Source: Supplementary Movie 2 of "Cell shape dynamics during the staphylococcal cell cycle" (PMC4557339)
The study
The authors use super-resolution and other microscopy to follow the shape and size of Staphylococcus aureus, a round bacterium about 1 µm across, as it grows and divides, and to test what peptidoglycan synthesis, autolysins (enzymes that cut the cell wall) and turgor pressure do in this.

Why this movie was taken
It is the fast time-lapse of dividing cells, made because imaging every few minutes is too slow to follow the separation of a mother cell into two daughters. Living cells of strain COL, from an exponentially growing culture, are on an agarose pad containing growth medium (TSB). The caption gives the imaging as differential interference contrast (DIC), with a 100x oil objective; no fluorescent marker or treatment is mentioned. Single panel, greyscale. Frames are 2 ms apart; the movie is a 60 ms segment (30 frames) of a longer recording. No clock or scale bar is visible in the frames seen.

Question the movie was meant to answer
On a millisecond timescale, does the shape or arrangement of dividing cells change, and if so, over how many frames?

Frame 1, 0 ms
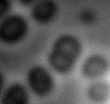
Staphylococcus aureus is a spherical bacterium whose peptidoglycan wall holds in a high turgor pressure. From other work, FtsZ guides synthesis of a septum that grows inward as a flat, double-walled plate, so the two daughters are first made inside one nearly continuous outer wall. Autolysins such as Atl and Sle1 then weaken the outer wall around the septum's edge. Once enough links are cut, stress in the wall can tear the rest, and turgor can round each flat septal face into a new curved surface. Enzymes cutting alone should separate daughters gradually, whereas mechanical failure should do it abruptly; 2 ms sampling can help tell these apart.

The central cell is probably late in division and still joined as one body. It is elongated, with two paler compartments divided by a darker oblique band where the septum should lie. Its outline is only slightly indented at one end of that band and almost straight at the other, so the daughters have not rounded away from each other. DIC cannot show whether the septum is closed or how far the wall has been cut. Several neighbours are rounder or oval with no clear division plane, as expected in an unsynchronised growing culture.

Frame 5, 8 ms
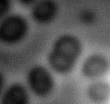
The dividing cell stays joined through these 8 ms. Its two compartments, the darker band between them and its outline are unchanged beyond frame-to-frame flicker, and its end-to-end length holds steady to within about half a percent. The almost straight side shows no sign of denting where the septum meets it, so there is no visible warning that the wall is about to open. The neighbouring cells also keep their shapes and positions.

This quiet stretch is expected whichever way the daughters separate. Wall synthesis and autolysin cutting change cell shape over seconds to minutes, so neither should be visible here. It also means that if the outer wall is already weakened, the links that remain still carry the turgor-driven stress and hold the septal faces flat. The interval therefore doesn't favour tearing over gradual cutting, but it gives a stable baseline against which a sudden change of shape would stand out.

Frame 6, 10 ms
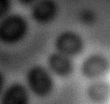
The mother cell has popped apart into two daughters within one 2 ms interval, with no partly open stage caught between frames. The single body at 8 ms is now two bodies, about 16% longer end to end, with a cleft cutting in from both sides. The cleft is wider on the side that was almost straight, and the daughters' centres have moved clearly apart. The upper daughter is nearly round, while the lower one is still oval and flatter along its new face. They still touch, or nearly so; DIC cannot show whether a strip of wall still joins them, though electron microscopy of this species shows fresh daughters hinged on one side (PMC4999543).

This speed favours mechanical tearing of the outer wall, probably after autolysins had weakened it. Peptidoglycan synthesis is far too slow to build new curved faces in 2 ms, so turgor probably bulged existing septal wall outward once its rim was released. Neither daughter visibly collapses, which argues against a large opening between them; in other work, wild-type S. aureus breaks its outer wall only where the septum is complete (PMC6760813). The neighbours keep their shapes, so the division belongs to this cell, but the one beside the lower daughter shifts away from the pair by about 1% of its width in the same interval, probably pushed by the lengthening pair directly or through the pad.

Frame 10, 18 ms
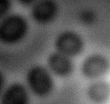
The two daughters closely hold the arrangement they reached at 10 ms. Through 18 ms the lower daughter stays oval beside its rounder sister, the cleft looks no deeper, and any widening of the gap between their centres is at most about half a percent of a cell width, too small to tell from flicker over so few frames. Nearly all of the visible change therefore happened within a single 2 ms step; a very slow further opening cannot be ruled out from this short stretch.

This pattern fits release of stored wall stress. Once the outer wall gave way, turgor and wall tension probably came close to a new balance almost at once, and drag from the surrounding fluid would prevent any rebound. Further reshaping of the lower daughter would probably need wall growth or remodelling, which is much slower. The daughters' continued closeness fits a remaining strip of wall acting as a hinge, but confinement by the agarose pad could also hold them there. Both keep their size, which further supports sealed compartments.

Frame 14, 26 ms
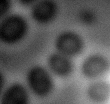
The two daughters are now creeping apart, 16 ms after the pop. The movement is tiny: their separation has grown by only about 1% of a cell width since 10 ms, too little to see by eye, but it is directed and steady, while other cells in the field show no such drift. The cleft and the lower daughter's oval shape look the same.

The smallness of this movement says something about what holds them. A free sphere about 1 µm across in water should jiggle by very roughly a tenth of its width over 8 ms, which would be visible here, yet neither daughter jumps or turns relative to the other. They are therefore restrained, but the separate neighbours are just as still, so the agarose pad could account for this without a remaining wall hinge. The slow parting could be the tail of the pop, as the pad, the surrounding fluid or any remaining wall link gives way under leftover stress; a slight tilt of the pair in depth could mimic it. No neighbour divides or changes shape in this interval.

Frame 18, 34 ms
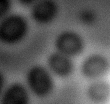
The two daughters keep edging apart, 24 ms after the pop, and their separation has now grown by about 2% of a cell width since 10 ms. Most of this movement is in the upper daughter; the lower one, which lies close to a neighbour, moves less. The outlines otherwise match those at 26 ms, and no neighbour changes shape or begins to separate. This opening is far slower than the pop, which moved the centres much further in one 2 ms step. It is also too fast to be wall synthesis, so a mechanical tail to the same event is more likely: slow yielding of a wall link, the pad or the fluid film around the cells.

Both daughters also keep their size, which argues against a large breach: turgor would probably drop within milliseconds through a wide hole, and the stretched wall would shrink. A small leak could take longer to show, so the lack of collapse rules out a large opening more securely than a pinhole.

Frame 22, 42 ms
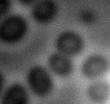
The slow separation of the two daughters continues, 32 ms after the pop, with their separation now up by about 2.5% of a cell width since 10 ms. The lower daughter is still oval beside its rounder sister, and no neighbour changes shape or starts to separate.

How the upper daughter moves helps to say what is yielding. Its near and far edges advance together, away from its sister, so it is shifting as a body rather than bulging further at its new face. If the newly exposed septal wall were giving way under turgor, the near edge should push toward the sister instead. The curved faces therefore seem to have come close to their final shape during the tear, with turgor held by wall tension, while the position of the daughters is still relaxing. Slow opening of a hinge or drag in the agarose pad could do this. Creep of the wall smaller than the DIC blur could still be missed, and slower reshaping by wall synthesis and hydrolysis over minutes lies outside this recording.

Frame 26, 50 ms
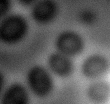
The two daughters are still drifting apart very slowly, 40 ms after the pop, by nearly 3% of a cell width in all since 10 ms. No neighbour separates or changes shape, and each daughter keeps its own outline, so the movement is in their arrangement rather than in their shape.

The lower daughter is still shorter along the line joining it to its sister than along its new face; it is about 1.25 times longer than wide, while the upper one is within 10% of round. That is the shape expected of half a mother cell whose flat septal wall has bulged only partway, probably because stiff peptidoglycan balances turgor before the cell becomes a sphere. A tilted cell could look similar, and DIC cannot separate the two. The steady outlines show that any yielding of the wall itself is too small to see over tens of milliseconds, but slower viscous relaxation over seconds remains possible.

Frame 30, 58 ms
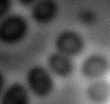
The two daughters end the recording 48 ms after the pop in almost the arrangement they took then, but slightly further apart. Since 10 ms the pair has lengthened by nearly 2%, about an eighth of what it gained in the pop, and the drift appears to be slowing over the last frames without having stopped. No neighbour separates or changes shape. For this cell, the answer is that the main change took at most one frame interval, one body at 8 ms and two at 10 ms, followed by a small, slow parting over tens of milliseconds. Two milliseconds is an upper limit, because the tear itself could have been faster.

Chance rotation bringing an already open cleft into view is an unlikely alternative. A free 1 µm sphere in water turns only about 4 degrees in 2 ms, and a joined pair would turn less. Sudden failure of the outer wall remains the better explanation. Autolysins probably prepared it over a much longer time, but with one event, no mutant and about 8 ms of baseline, this movie cannot test that.

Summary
*Staphylococcus aureus* builds its daughters inside a shared outer wall. From other work, a flat septum divides the cell, autolysins weaken the wall around its edge, and turgor keeps that wall under stress. At 0 ms the central cell was one elongated body with two compartments and a probable septal band between them. It stayed joined and unchanged through 8 ms. By 10 ms it had become two daughters with a cleft between them, wider on the side that had been straighter, and the neighbour beside the lower daughter was nudged away by about 1% of its width. The upper daughter was nearly round and the lower one oval. From 10 to 58 ms both kept their shapes, but they crept about 3% of a cell width further apart, mostly by movement of the upper daughter as a body. The neighbours kept their shapes throughout. This large step with a small slow tail suggests that the weakened outer wall tore suddenly, that turgor bulged existing septal wall outward until wall tension balanced it, and that the daughters' positions then relaxed slowly. Wall synthesis is too slow to explain the step. Enzyme cutting probably prepared it, but this movie does not show that stage.

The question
Yes: for this cell, shape and arrangement changed together within a single frame interval. It was one body at 8 ms and two clearly clefted daughters at 10 ms, with no intermediate frame. The movie therefore clearly answers how many frames the main change took: one step of at most 2 ms, which is an upper limit. Later frames look alike by eye, but measured positions show a slow further separation, about an eighth as large as the step, spread over the remaining 48 ms. The movie only partly answers the wider question about dividing cells, because it captures one event. It also does not directly show the tear, septum closure, autolysin activity or any remaining wall connection.

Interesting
1. The cleft opened wider on one side. The wall may have torn from there and left a hinge opposite, as electron microscopy has shown in this species (PMC4999543), though projection or pad confinement could look similar. I am moderately confident in the asymmetry and unsure of the hinge here. Labelling the mother's outer wall, then imaging daughters by super-resolution or electron microscopy, would look for a bridge.

2. The daughters differ: one is nearly round, the other oval and apparently smaller. Their septal faces may have bulged unequally, or the lower cell may be tilted or at a different focus. I am fairly sure of the projected difference, but not of its cause. Three-dimensional membrane-dye imaging of many fresh pairs would separate these.

3. The pair became about 16% longer end to end during the pop, then nearly 2% longer over the next 48 ms. In the pop, existing volume may have been redistributed, or the wall stretched as a little water entered. The slow part may be a hinge opening, the pad yielding, or a tilt in depth. Both lengthenings look real; their mechanisms are guesses. Three-dimensional volumes before and after popping, at different medium osmolarities and pad stiffnesses, and recordings lasting seconds would test them.

